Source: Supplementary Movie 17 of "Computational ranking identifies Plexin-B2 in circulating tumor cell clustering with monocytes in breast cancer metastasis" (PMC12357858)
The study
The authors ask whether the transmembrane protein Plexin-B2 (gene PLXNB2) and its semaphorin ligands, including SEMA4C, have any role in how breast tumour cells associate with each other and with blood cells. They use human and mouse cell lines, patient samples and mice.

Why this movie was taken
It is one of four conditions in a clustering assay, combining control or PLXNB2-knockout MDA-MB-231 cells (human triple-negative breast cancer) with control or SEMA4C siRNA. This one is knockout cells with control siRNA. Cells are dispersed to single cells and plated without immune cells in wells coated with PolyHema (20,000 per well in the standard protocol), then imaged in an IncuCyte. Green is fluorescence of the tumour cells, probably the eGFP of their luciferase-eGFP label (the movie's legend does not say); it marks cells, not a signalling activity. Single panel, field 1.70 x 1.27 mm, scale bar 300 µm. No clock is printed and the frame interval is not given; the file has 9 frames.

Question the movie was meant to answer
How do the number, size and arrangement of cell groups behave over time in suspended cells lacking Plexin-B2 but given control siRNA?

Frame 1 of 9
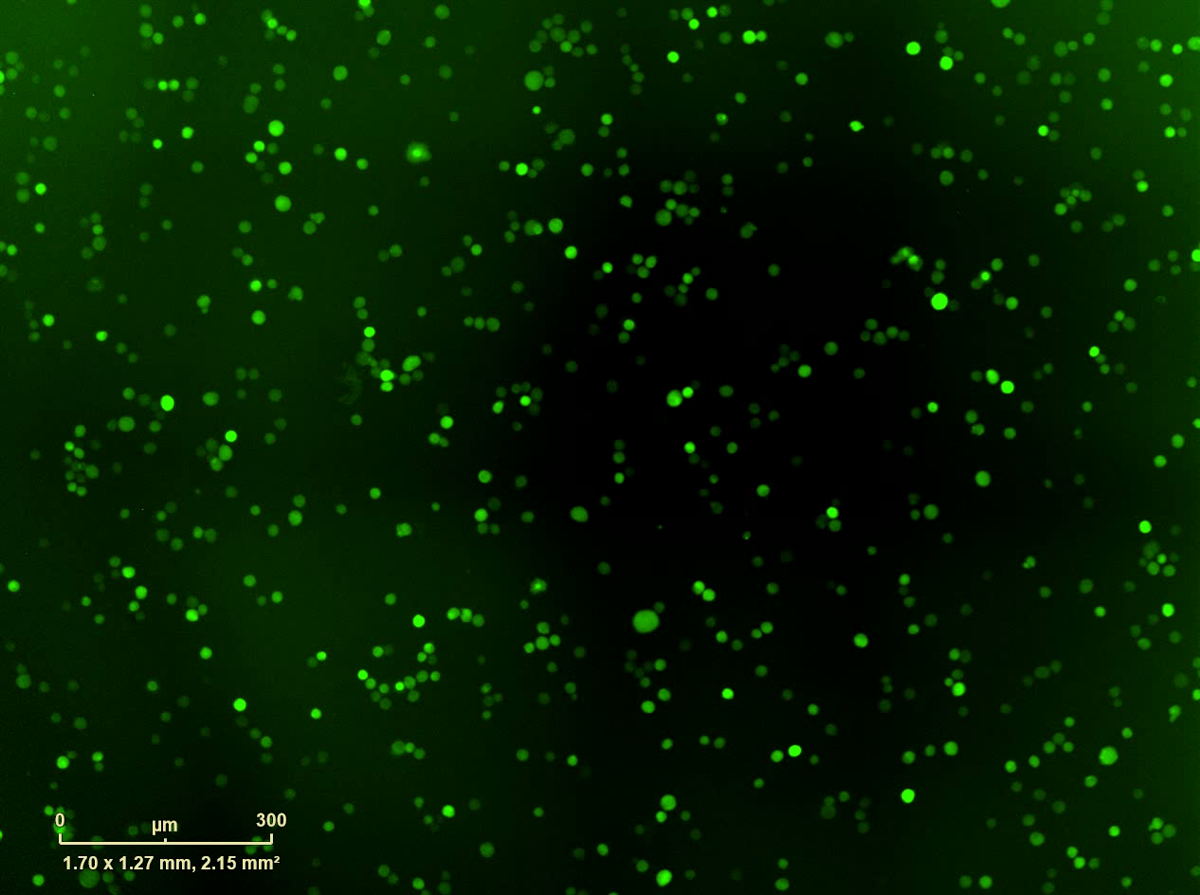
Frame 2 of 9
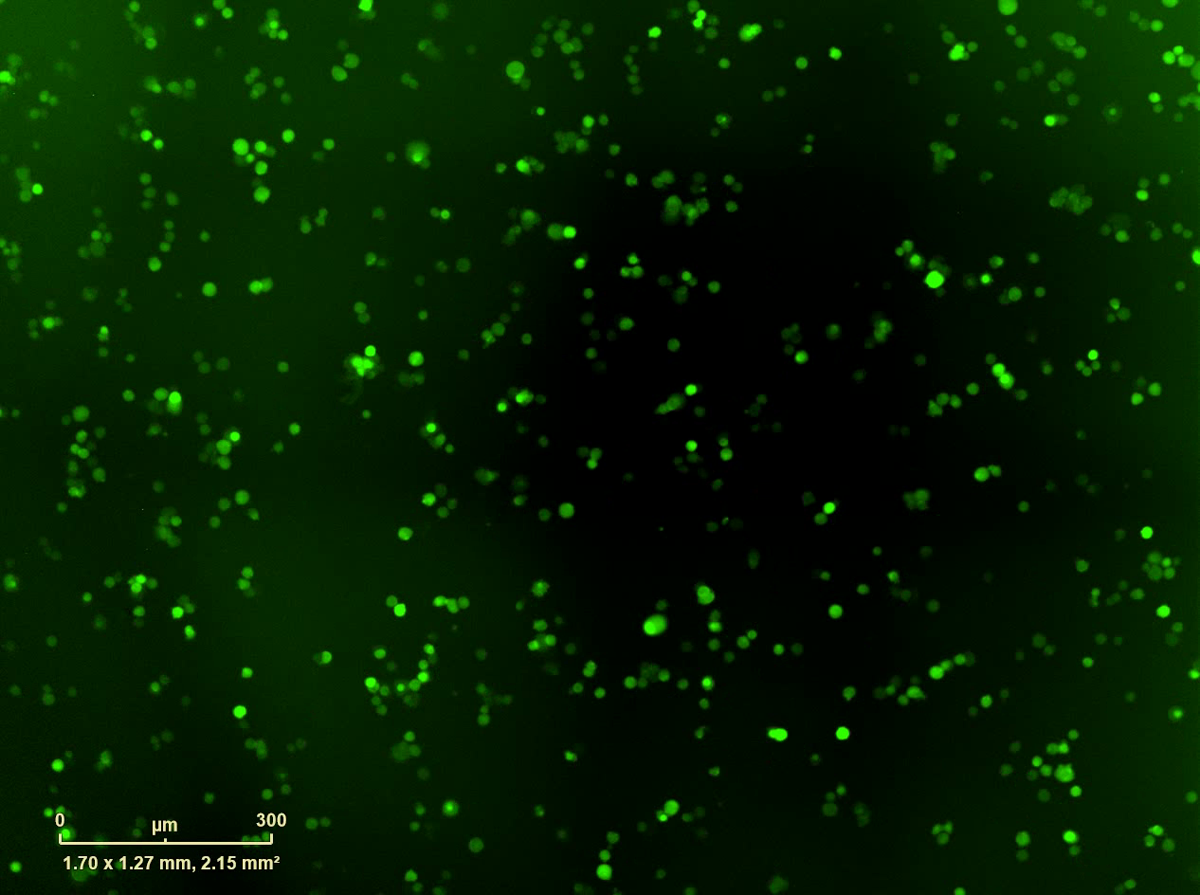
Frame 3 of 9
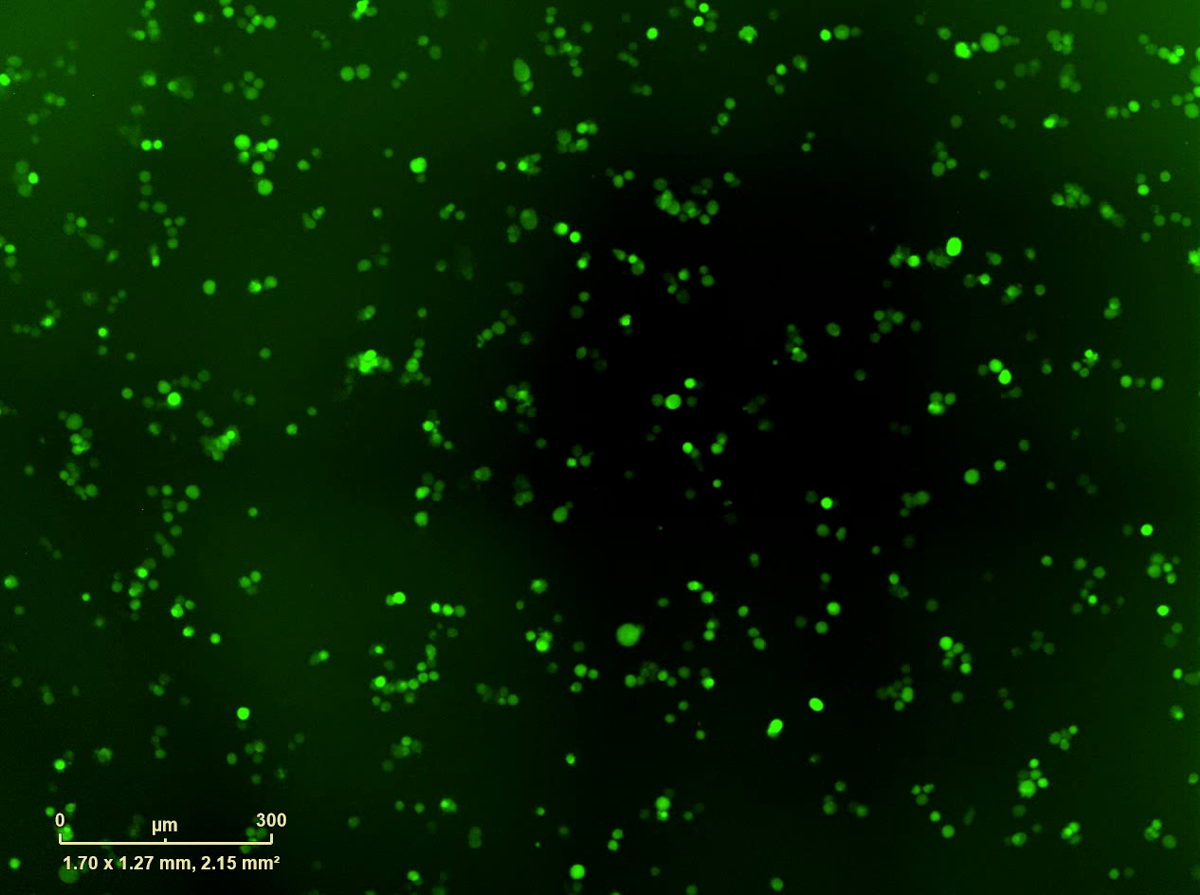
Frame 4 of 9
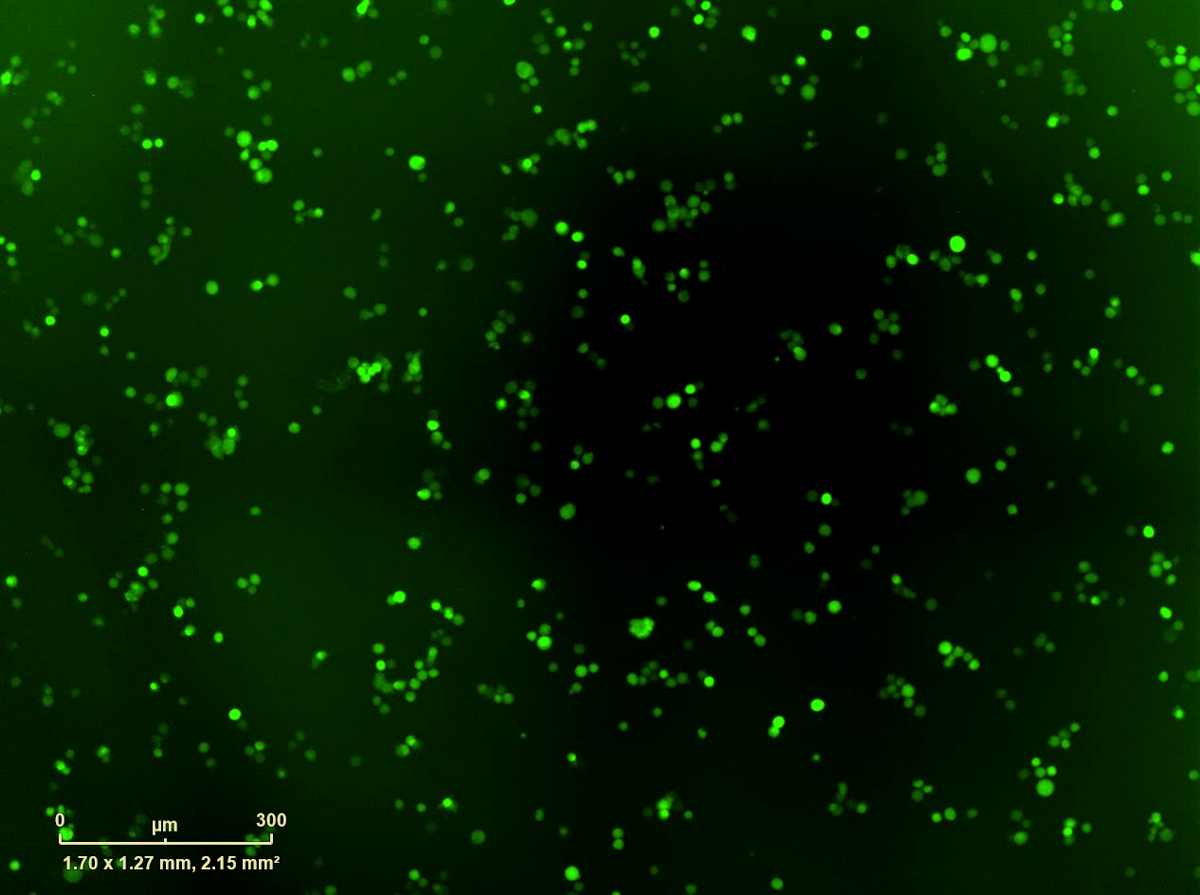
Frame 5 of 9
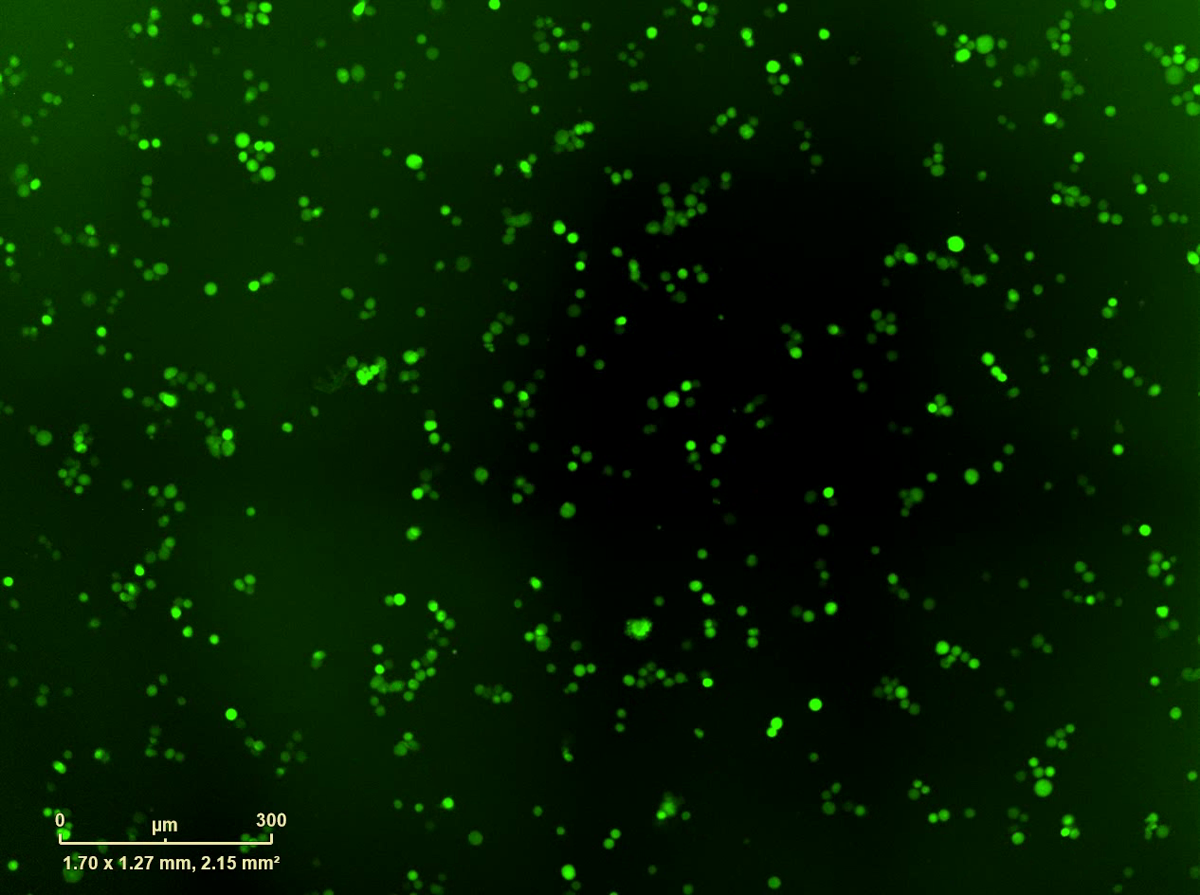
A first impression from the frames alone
Movement dies down across the whole population, so the final pattern may be frozen in place, not held by adhesion. Seen: typical displacement falls from about 13 µm in the first interval to about 3 µm by frames 4-5 and 1-2 µm at the end, while many cells are still isolated (about 42% without a neighbour within 20 µm). Many single cells, and neighbours separated by small gaps, also keep their relative positions late on. Inference: arrest that includes isolated cells cannot come from cell-cell adhesion alone. Settling, loss of convection or weak floor attachment may close the window for encounters. Plexin-B2 could then matter mainly in the early mobile phase, by raising capture per encounter or by changing motility or floor attachment.

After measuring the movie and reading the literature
Knockout cells stop moving before they can cluster
In this well of tumour cells lacking Plexin-B2, single cells and small groups alike come to rest within about five frames while about half still touch no other cell, whereas cells in two control wells keep drifting and merging, so poor clustering in this well may partly reflect cells stuck in place; whether the missing protein or the well itself causes this is untested.

What cannot be settled comes first. There are no beads, no rocking, no replicate wells and no printed clock, and of three knockout wells opened, two arrest and one does not. The cause is therefore open.

The observation itself holds. In Movie 17, knockout cells with control siRNA, median displacement falls from at least 13 µm to about 1 µm per frame. Isolated cells stop along with grouped ones: 58 of 240 isolated cells stay within 7 µm in the first interval and 135 of 149 by frames 5-6; for grouped cells, 60 of 200 and 220 of 248. The arrest is not complete, since 26 of 131 isolated cells find no partner within 7 µm in the last interval. Neighbours separated by a gap keep it, and 53% of cells are still single. Frame 9 copies frame 8, and the field jumps about 73 µm at frames 6-7; neither makes the arrest.

The other Fig. 4f knockout well, Movie 18, does the same (78 of 85 isolated cells still at 5-6). The two control wells slow too, but stay far more mobile and merge into clusters. They already differ in the first interval.

A test asked whether flow died or cells lodged singly. Through frame 5 in Movie 17, still cells are no more likely to lie beside other still cells than chance, and remaining movers tend to share a direction. That favours cells lodging one by one while fluid still carries others. Later stillness is weakly patchy, Movie 18 supports the direction result only in part, and the cells do not spread, so floor attachment stays an inference.

Movie 10, knockout cells from another experiment, counts against a genotype rule: 37 of 480 cells still at 5-6, with large clusters by frame 7. A coating, well or day effect is the likelier cause.

The paper plots cluster area and number and calls clustering independent of motility, from Transwell and FAK assays. Those do not measure movement on PolyHema. The nearest opened paper, on PKN2, already ties slow movement on polyHEMA to poor aggregation; Plexin-B2 is known to change adhesion in other cells. What is left as new is the arrest of isolated cells in two knockout wells, cause unproven.

Verdict: observation confirmed, interpretation partly supported. In these two wells encounters end early, so cluster size there does not measure adhesion alone. Capture at equal encounter rate was not measured, and the adhesion model is not refuted.

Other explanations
1) Neighbour adhesion causes the arrest. Seen against: isolated and grouped cells stop together (135/149 and 220/248 at 5-6) and gaps persist. Under 10%. For a role of adhesion in grouping: touching pairs are kept more often as time goes on (0.67 to 0.97), grouping exceeds random placement, and grouped cells are slightly stiller late. Capture at equal encounter rate was not measured, so the paper's adhesion model is not refuted.
2) Loss of flow in the well without floor attachment. About 25%. Against: intermixed still and moving cells early; for: weak late correlation of stillness. No bead control.
3) Frame timing, linking or repeated frames. Under 5%: random-offset control, frame 9 dropped, companions have similar frame counts. Intervals are unprinted; controls also slow up to frame 6 (Movie 16 still 24/496 to 96/235; Movie 15 77/903 to 253/608), so part of the slowing is common to all four wells.
4) Clustering itself makes cells mobile. As sole account about 10%: isolated control cells are also mobile (Movie 16 8/47, Movie 15 6/28 still at 5-6), but those counts are small.
5) Poor health. About 10%. Cells stay round and bright; the paper's Fig. S4b shows no viability difference, not in these wells.

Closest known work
PMC7787963 (opened, passages), nearest: PKN2-depleted fibroblasts rarely aggregate on flat low-attachment plates; tracked for the first hour on polyHEMA they move more slowly, and they do form initial aggregates in U-bottom wells, so fewer contacts are blamed. Same: low mobility in this kind of assay as the reason for poor aggregation. Left as new: progressive arrest of isolated cells in two Plexin-B2 knockout wells, with control wells still mobile; cause unproven.
PMC8517024 (opened, passages): Plexin-B2 alters cell-cell and cell-matrix adhesion in stem cells; KO aggregates are weaker. PMC7846610 (opened, passages): KO glioblastoma stem cells adhere more to each other, with fewer but larger aggregates. Neither tracks suspended breast cancer cells. PMC8120216 (search result only): tumour cell clustering assay.

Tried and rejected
Adhesion as the cause of arrest (isolated cells stop too). Linking chance (random-offset control). Field jump at 6-7 read as cell motion (removed). Zero motion at 8-9 (duplicate frame). Spreading as proof of attachment (none seen). Link medians in mobile wells (near chance; still counts used instead). A simple genotype effect (Movie 10). Complete arrest (20% of isolated cells unmatched within 7 µm at 7-8). Merged spots in dense groups make cluster sizes in Movies 10, 15 and 16 underestimates. One field per condition.

